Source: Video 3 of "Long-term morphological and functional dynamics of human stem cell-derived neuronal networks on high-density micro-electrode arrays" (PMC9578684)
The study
The authors induce human iPSCs (iNGN-EGFP line) to become neurons with doxycycline, reseed them on high-density micro-electrode chips, and follow network shape and electrical activity for about three months.

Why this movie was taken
It gives the electrical counterpart of the microscopy time lapse. It is not a light image: each map is a full activity scan of one chip's sensor area (120 × 220 electrodes, 17.5 µm pitch), each electrode recorded for 30 s, about 25 min per scan. Colour is firing rate: black none, blue medium, red highest. The colour scale is not normalised between days, so colours cannot be compared as absolute rates. Single panel, untreated culture. Printed label: days post induction (dpi), from 22 to 90; scans were roughly weekly, and how the frames between scans were made is not stated. Printed scale bar 250 µm; it does not seem to fit the stated sensor width of 3.85 mm, so treat sizes with caution.

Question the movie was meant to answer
How are active electrodes distributed over the sensor, and does this distribution change with culture age?

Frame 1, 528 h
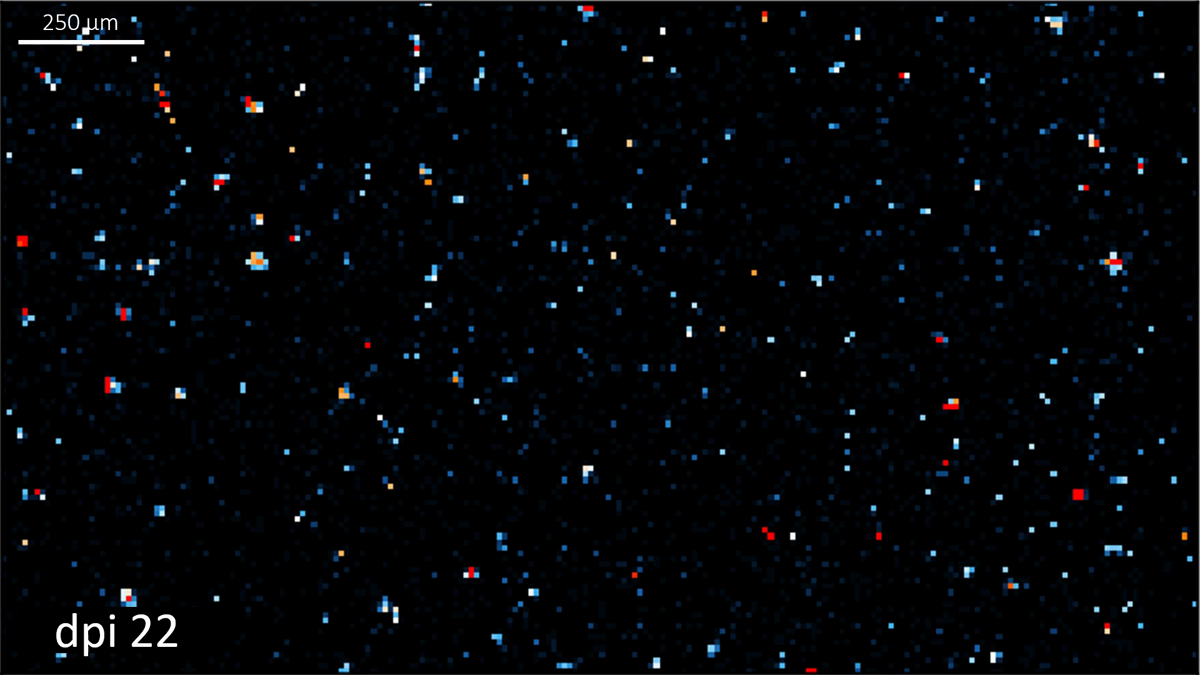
The system is a network of human neurons grown from iPSCs, in which doxycycline switches on neurogenin transcription factors and drives the cells out of pluripotency. Each neuron fires when voltage-gated sodium channels open, and the resulting current, typically strongest near the axon initial segment, leaves a small extracellular voltage dip that nearby electrodes count as a spike. Because electrodes are read in turn over about 25 minutes, the map shows where firing occurs and how often, but not whether cells fire together. The experiment asks how these firing sites redistribute as neurons mature, connect and possibly move over three months.

At dpi 22 the neurons are already excitable, but detectable firing is sparse. Active sites are scattered across the whole sensor with no dominant territory, and the fastest are single electrodes or compact groups of a few, often flanked by slower ones. At 17.5 µm pitch, such a group probably reflects one neuron, or a few close together, with neighbouring electrodes catching only its larger spikes. A few short strings of active electrodes may follow axons. Silent areas need not lack cells: neurons there may be immature, quiet or poorly coupled to the chip. The faintest scattered signals could be weak, distant spikes or noise crossing threshold.

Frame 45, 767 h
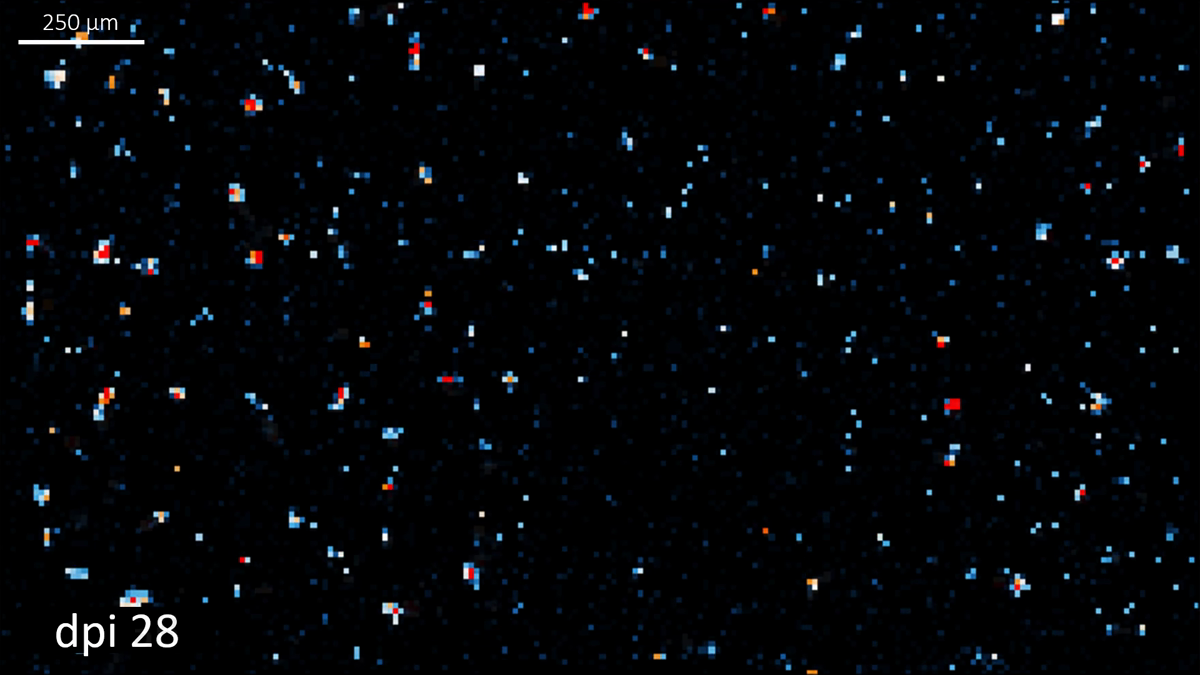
By dpi 28 firing is gathering into larger local footprints, while the network keeps its scattered layout. Many strong sites persist at or within an electrode or two of their dpi 22 positions, so probably the same neurons, or their neighbours, have stayed active and largely anchored for six days. Around them, especially in the left third, new groups of several electrodes appear, and one compact site becomes an elongated streak.

Probably the neurons are maturing: a higher sodium-channel density, growing axons and closer contact with the chip would let one cell's spikes cross threshold on more electrodes. The streak and a short diagonal string fit spikes running along an axon, though several adjacent cells could look the same. Some isolated sites fade and one group seems displaced by a few electrodes, through either migration or a switch in which neuron fires. The dimmest scattered signals also thin out, but the unnormalised scale could cause that. The two scans are merely blended, so the timing of the change is unknown.

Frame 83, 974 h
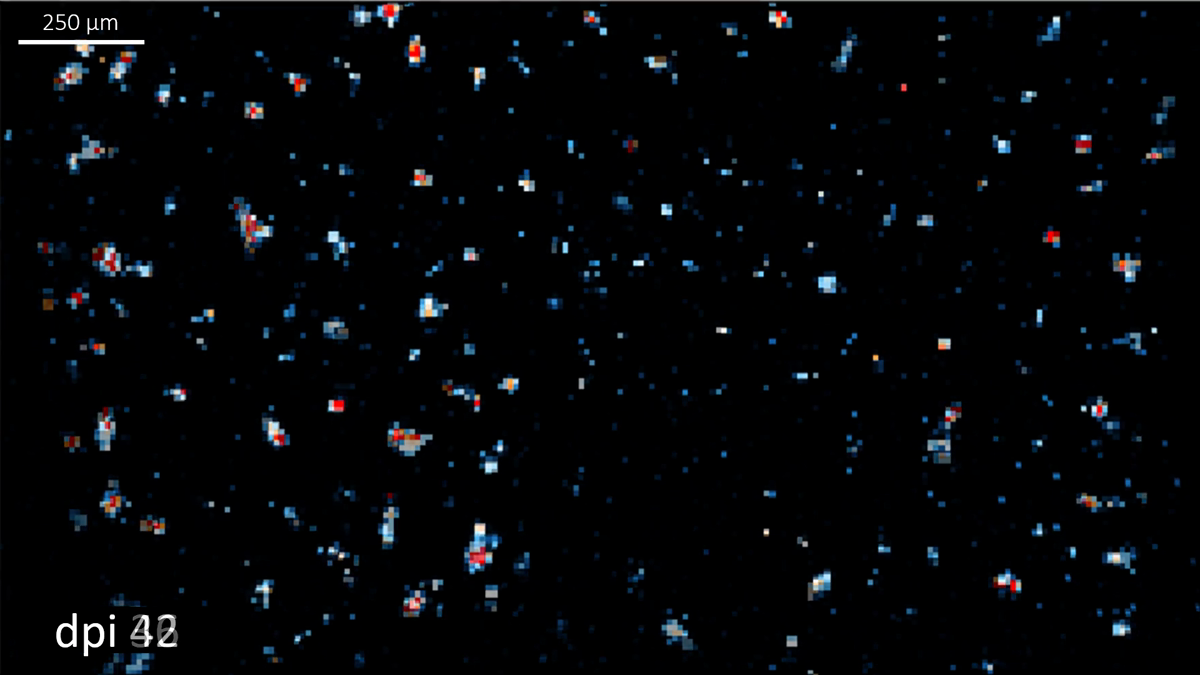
Firing is gathering from scattered single electrodes into broader clusters, in two steps. By dpi 36 many isolated sites, including the faintest, have fallen silent (lone active electrodes drop from about 130 to 70) while compact groups persist. The signals now arriving from dpi 42 include patches several electrodes wide, mostly in the left two-fifths of the sensor; new small sites arrive with them. The middle keeps mainly small, slower sites. This frame blends both scans, so a displaced site can look enlarged, but some incoming patches are broad themselves.

In the upper left, two separate strong sites gave way to a streak spanning the gap by dpi 36, which is now becoming a denser cluster. Cell bodies are probably drawing together: the companion EGFP time lapse, whose clumps line up with these firing sites, shows a clump here at dpi 42. In cultured locust neurons, tension along neurites drives such migration when it outweighs adhesion (PMC3904852). Larger spikes could add to it.

The gathering is mostly local, since most fast sites keep activity within two electrodes of their earlier places. The outermost left margin is emptying, however, from about 44 active electrodes at dpi 28 to 15 at dpi 42, while the EGFP-labelled bundle along that border moves inward.

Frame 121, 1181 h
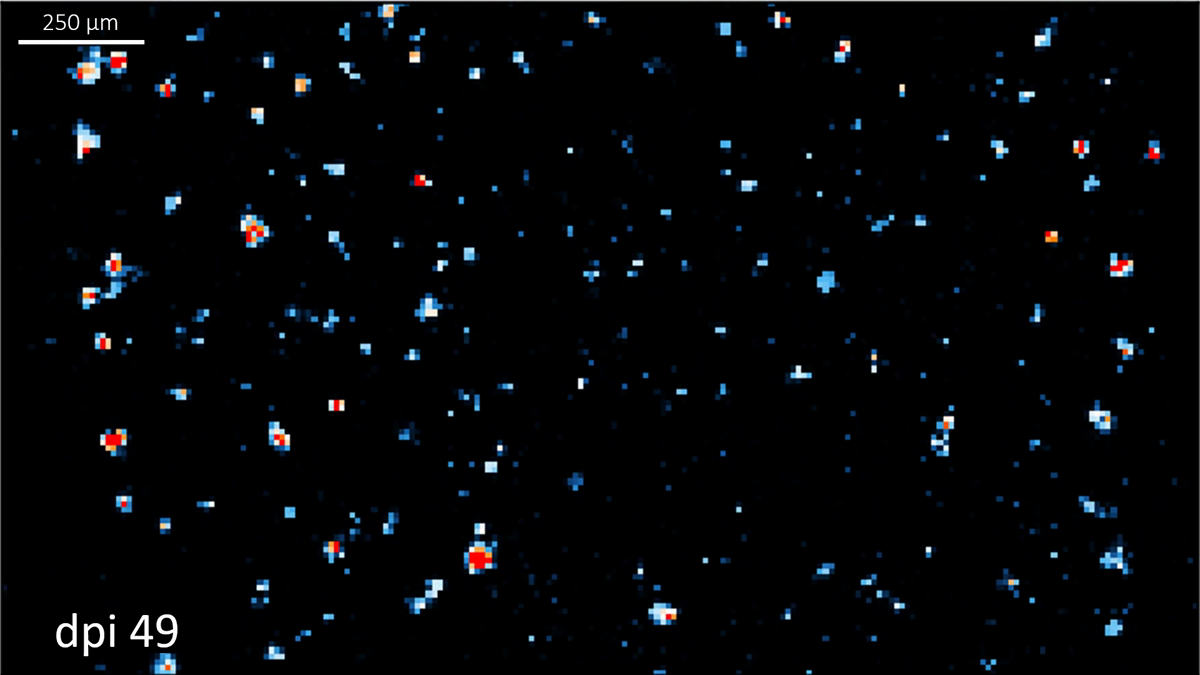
Firing is now concentrating in more compact foci, while many small sites between them fall quiet. The upper-left site that was a streak at dpi 36 is an irregular cluster at dpi 42 and a rounded one by dpi 49, where the companion EGFP images show a cell clump, so its cells have very probably drawn together. Two other strong sites, near the left edge and in the lower left-centre, also become rounder, with a fast core and slower rim. A clump of neurons would produce this, although larger spikes from one strong neuron could contribute.

Near the left edge, slower electrodes now link two active sites, probably along the bundle of neurites and cells that EGFP shows there. The outermost left margin keeps emptying, down to about seven active electrodes. Consolidation is not uniform: a broad, fast patch left of centre at dpi 42 is nearly gone by dpi 49, with no comparable new focus beside it. An EGFP clump is still present at that place, so its neurons probably fell silent or lost contact with the chip rather than dying or moving away.

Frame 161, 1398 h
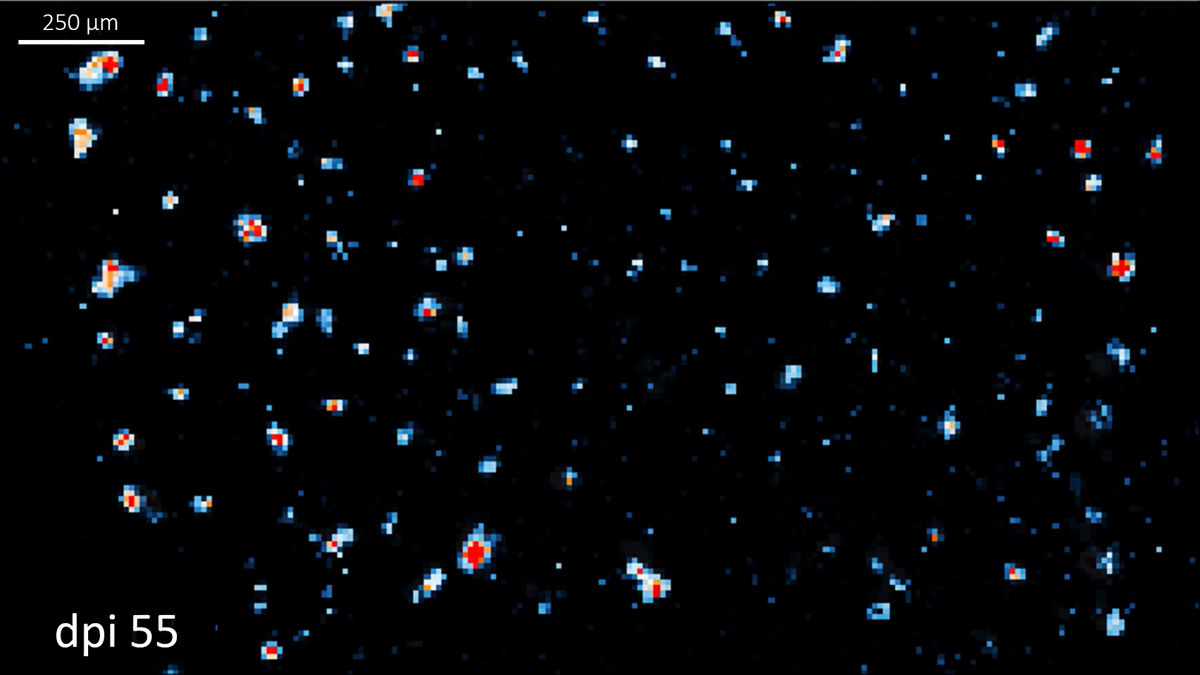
Neighbouring firing sites are now fusing, which strengthens the idea that neurons are drawing together into clumps. Near the left edge, the two sites linked by slower electrodes at dpi 49 become one dense cluster by dpi 55, and the close pair in the upper left becomes one elongated focus. The fast site in the lower left-centre also takes in the small satellite beside it. The earlier bridges probably marked neurites or cells under tension that pulled their somata together. In other human iPSC-derived cultures, small clusters likewise fuse gradually into larger ones (PMC9581577).

A lower-central cluster now lies about six electrodes inward, roughly 110 µm by the pitch, and is longer. The companion EGFP images show a neurite bundle with clumps along this border moving inward by about five electrodes over the same interval, so its cells were probably dragged as a group. Elsewhere one strong left-edge site shrinks and moves slightly inward, while two slow clusters on the right border thin to a few electrodes. EGFP clumps remain there, so those neurons probably quieted or lost contact rather than dispersing. Many smaller sites stay in place.

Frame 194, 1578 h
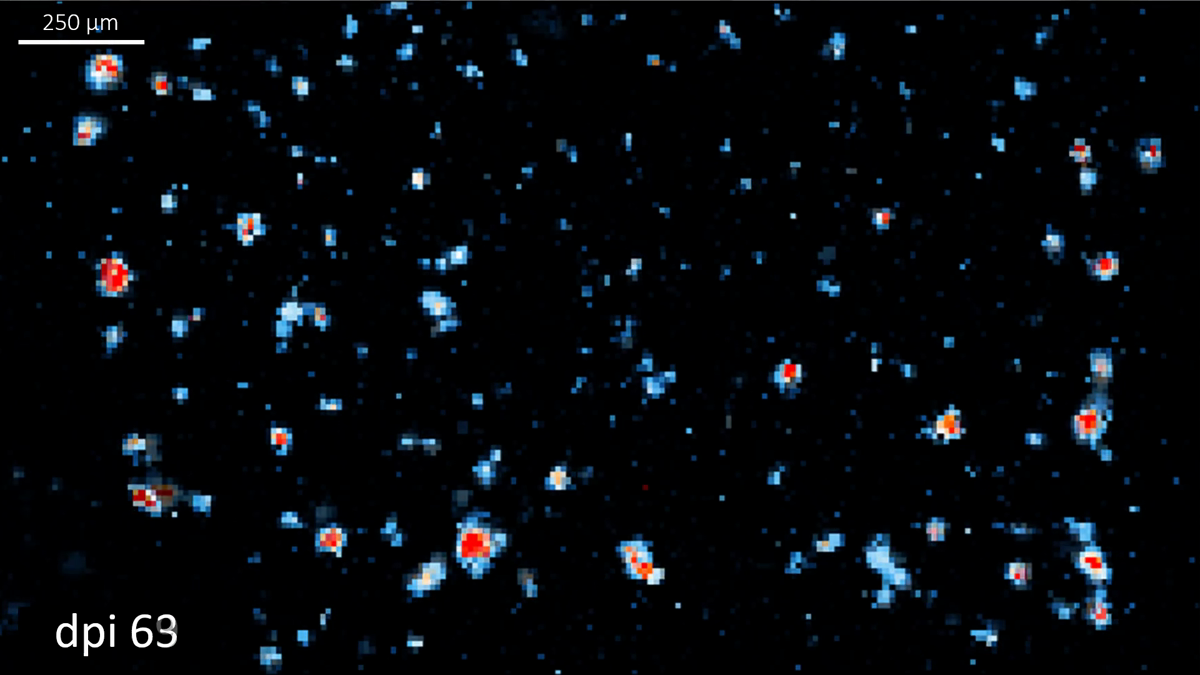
Firing now strengthens sharply in the lower right, where the dpi 55 scan had mostly slow, scattered electrodes: active electrodes there nearly triple by dpi 63, from about 80 to 220. Several right-edge groups become compact patches with a fast core and slower rim, and scattered sites beside them join into a branched, slower patch. The companion EGFP images already show clumps here by dpi 55, so larger spikes, higher rates or better contact with the chip probably explain this more than cells newly gathering. The quieting of the right-border clusters at dpi 55 was therefore reversible.

At the left edge and in the upper left, the fused clusters round up, as cell clumps under tension would. One right-edge site now lies about three electrodes (roughly 50 µm) inward, probably carried by the border bundle, which also moves inward in EGFP. Meanwhile several small, fast sites in the upper half slow down; gains and losses within one map argue against a simple scale change. The next scan is already blending in, with a faint bridge joining two right-edge clusters.

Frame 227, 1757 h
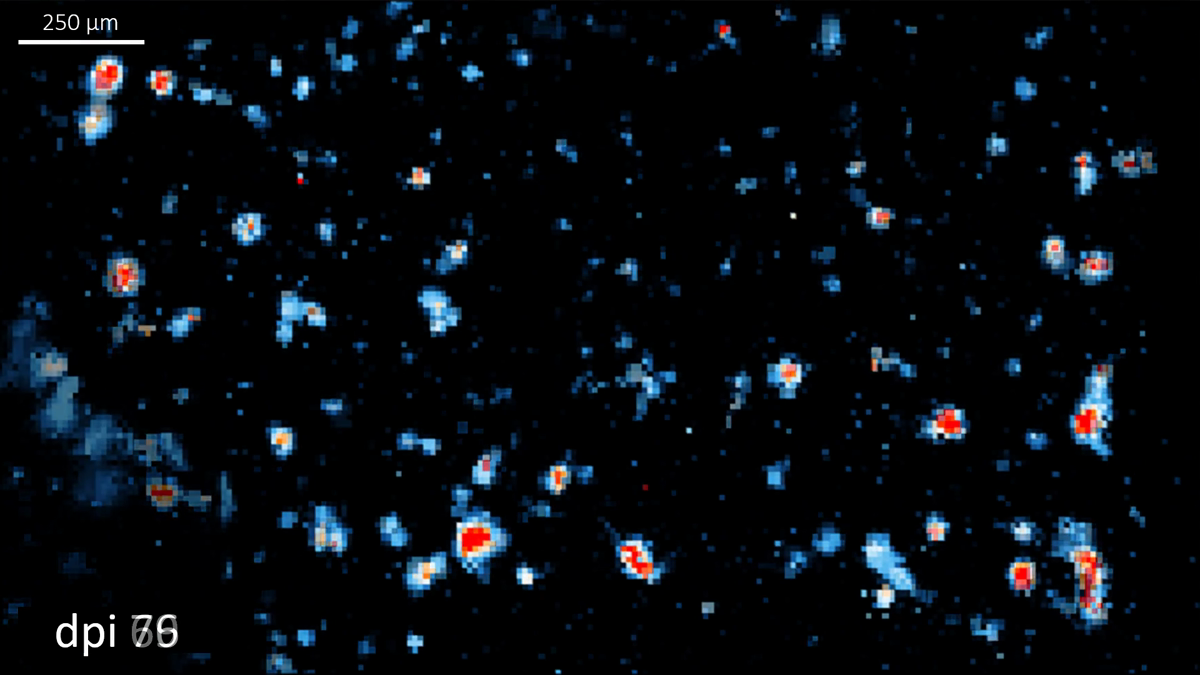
The network changes in two steps. By dpi 69 it mostly consolidates: the bridge between two right-edge clusters becomes solid, and the fast core of the lower-left site shifts about four electrodes (70 µm) inward while the site lengthens and joins its satellite. Most other sites hold their position.

The next scan, now blending in (dpi 76), brings something new: a broad, lobed band of slow firing from the left edge toward that lower-left cluster, where dpi 69 was nearly silent. The companion EGFP time lapse shows a dense sheet of labelled cells advancing from the lower-left corner, over roughly 6% of the sensor at dpi 69 and 10% at dpi 76, when it reaches the border bundle. The band lies inside this sheet, behind its front. At dpi 69 the sheet was almost silent electrically, so it may be proliferating cells that escaped neuronal conversion; induction of iNGN cells gave over 90% neurons, not all (PMC4299601). No marker identifies it. The band's firing probably comes from neurons or axons that the sheet overran or lifted off the surface, which would blur their signals, although raised noise counted as spikes is possible.

Elsewhere, the upper-left pair now touches and the lower-right clusters merge into a fast streak, both consistent with continued clumping, although blending exaggerates overlap. The lower-left core fades as the sheet arrives.

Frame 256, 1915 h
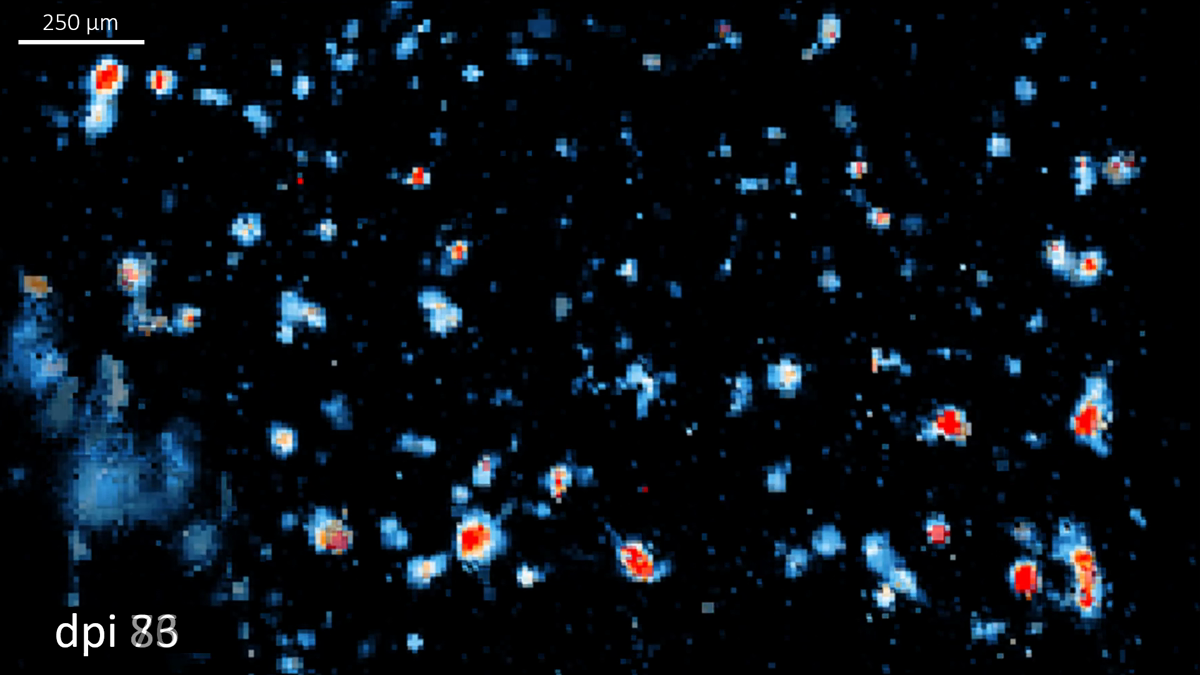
The left-edge band persists from dpi 76 into the next scan, now blending in (dpi 83), so it was not a one-scan artefact, but it is reorganising. Its lower end spreads into a diffuse, two-lobed mass about 25 electrodes (440 µm) wide, a middle lobe dims, and a small fast focus appears at its upper tip. Thin strands of active electrodes also run away from the mass, as neurite bundles might.

The firing lies in the territory of the advancing cell sheet that EGFP shows at dpi 76, so the reorganisation probably reflects this sheet pushing over and displacing the neurons and axons of the border bundle. The smooth, slow firing could come from cells held slightly off the surface, or from some excitable cells within the sheet, though locally raised noise remains possible. The lower-left fast core is already silent at dpi 76, when the sheet reached its place, so its cells were probably pushed aside or lifted off the electrodes.

Away from this corner most sites hold position, so the disturbance is local. Above the mass, one fast cluster slows as firing links it to the groups below, and a lower-left-centre patch gains a faster core.

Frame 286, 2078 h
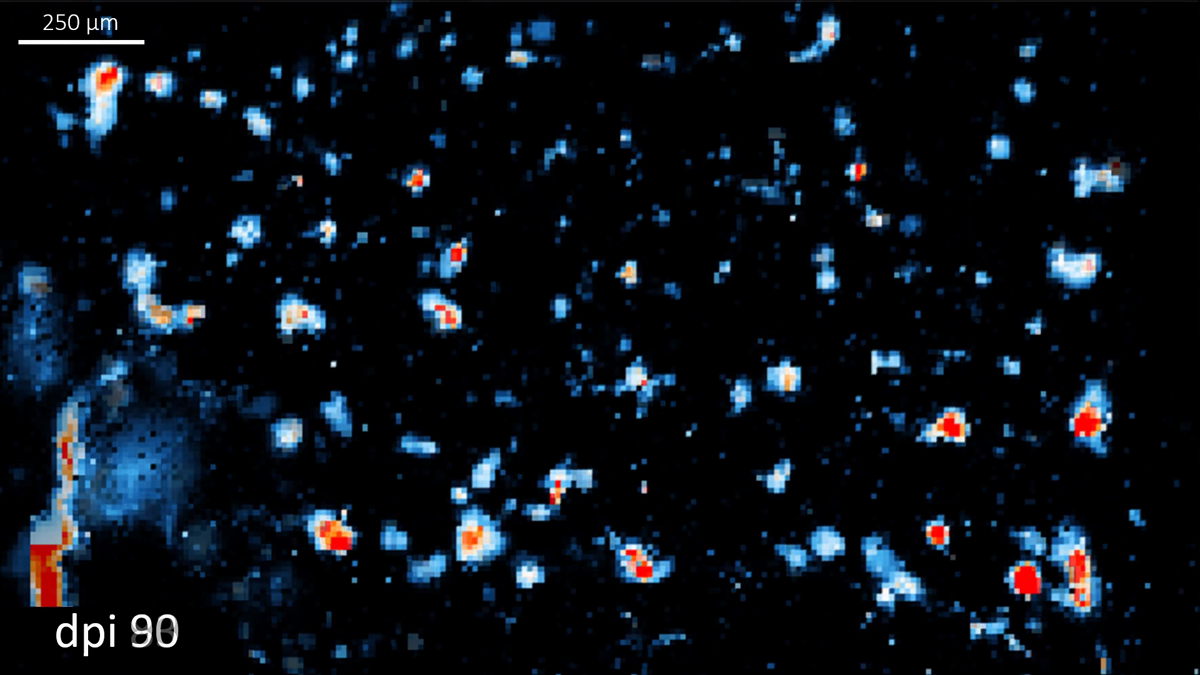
The disturbed corner reorganises again while most of the network stays put. Between dpi 83 and the incoming dpi 90 scan, the diffuse two-lobed firing field becomes one rounder patch, its neighbouring satellite fades and faint strands extend from its upper side. This is not the cell mass contracting: the companion EGFP images show the invading sheet covering more of the sensor at dpi 90 (at least 13%) than at dpi 76 (about 10%), with the firing patch inside it. The patch more likely marks where neurons, axons or excitable cells within the sheet still couple to the electrodes.

Along its left flank, where dpi 83 showed only a thin strand lower down, a continuous, very fast streak appears. It could be an axon bundle overrun by the sheet, carrying many cells' spikes past each electrode, but the bright sheet hides any bundle in the EGFP image. The streak joins a fast block with straight left and upper edges, which cells are unlikely to make; neighbouring scan blocks may have been read at different times, or one picked up noise. Its straight lower edge is only the printed label covering the map. I would not read that block's rate as neuronal firing, and the streak is only tentatively so.

Elsewhere, most clusters keep their positions with modest rate changes. At the right edge two linked sites become one slower patch and the pair above them joins; EGFP shows the matching clumps touching, so late consolidation continues gently.

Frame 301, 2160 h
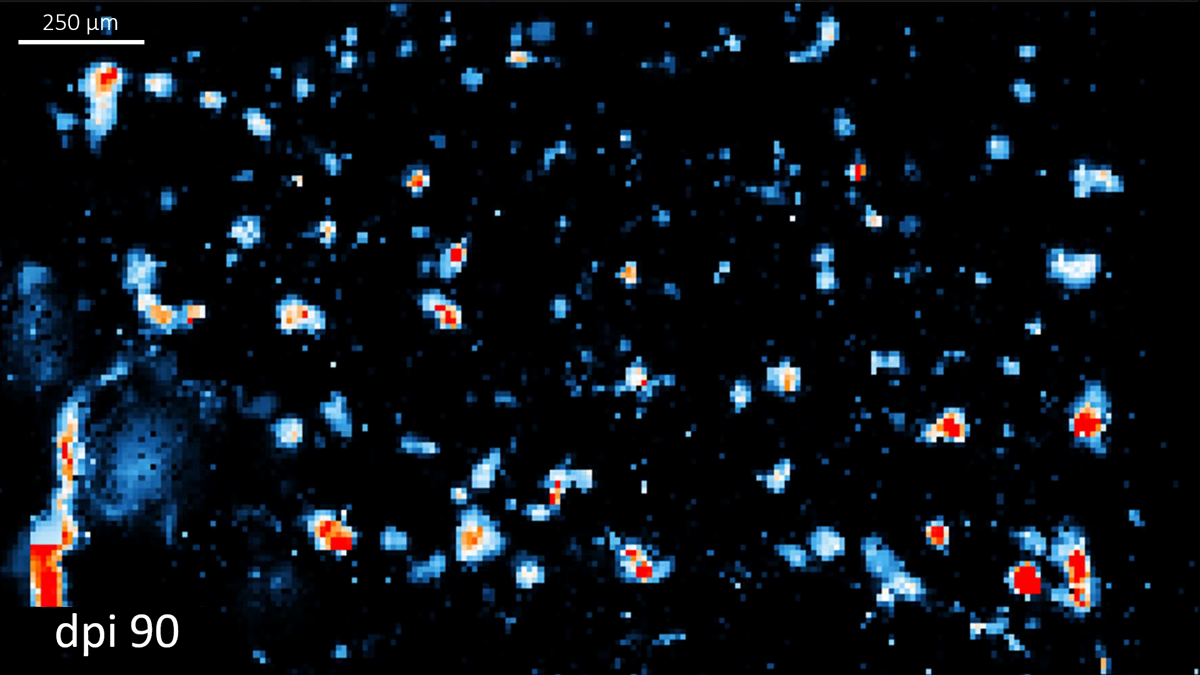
The network shows no new change here: the last traces of dpi 83 fade, leaving the dpi 90 scan alone, which then holds still. That hold is one scan displayed for longer, not evidence that the neurons were stable.

Without blending, the left-flank streak is continuous and bends at its upper end toward the L-shaped cluster above. A path like this fits an axon bundle better than a row of separate cells, although its straight-edged lower block remains suspect and the sheet of cells covering this corner in the EGFP images hides any bundle. The rounded patch beside it keeps its slow, graded firing, and a second diffuse patch persists at the left edge; both lie inside the sheet, while other parts of it stay silent. Sheet and active field are therefore not the same thing.

By dpi 90, firing has moved from scattered single electrodes into separated clusters, many with fast cores, while small, slower sites remain between them. Clumping explains much of this, because EGFP clumps match the firing sites at this age. Maturation and contact with the chip probably account for changes in rate, which the firing map alone cannot separate.

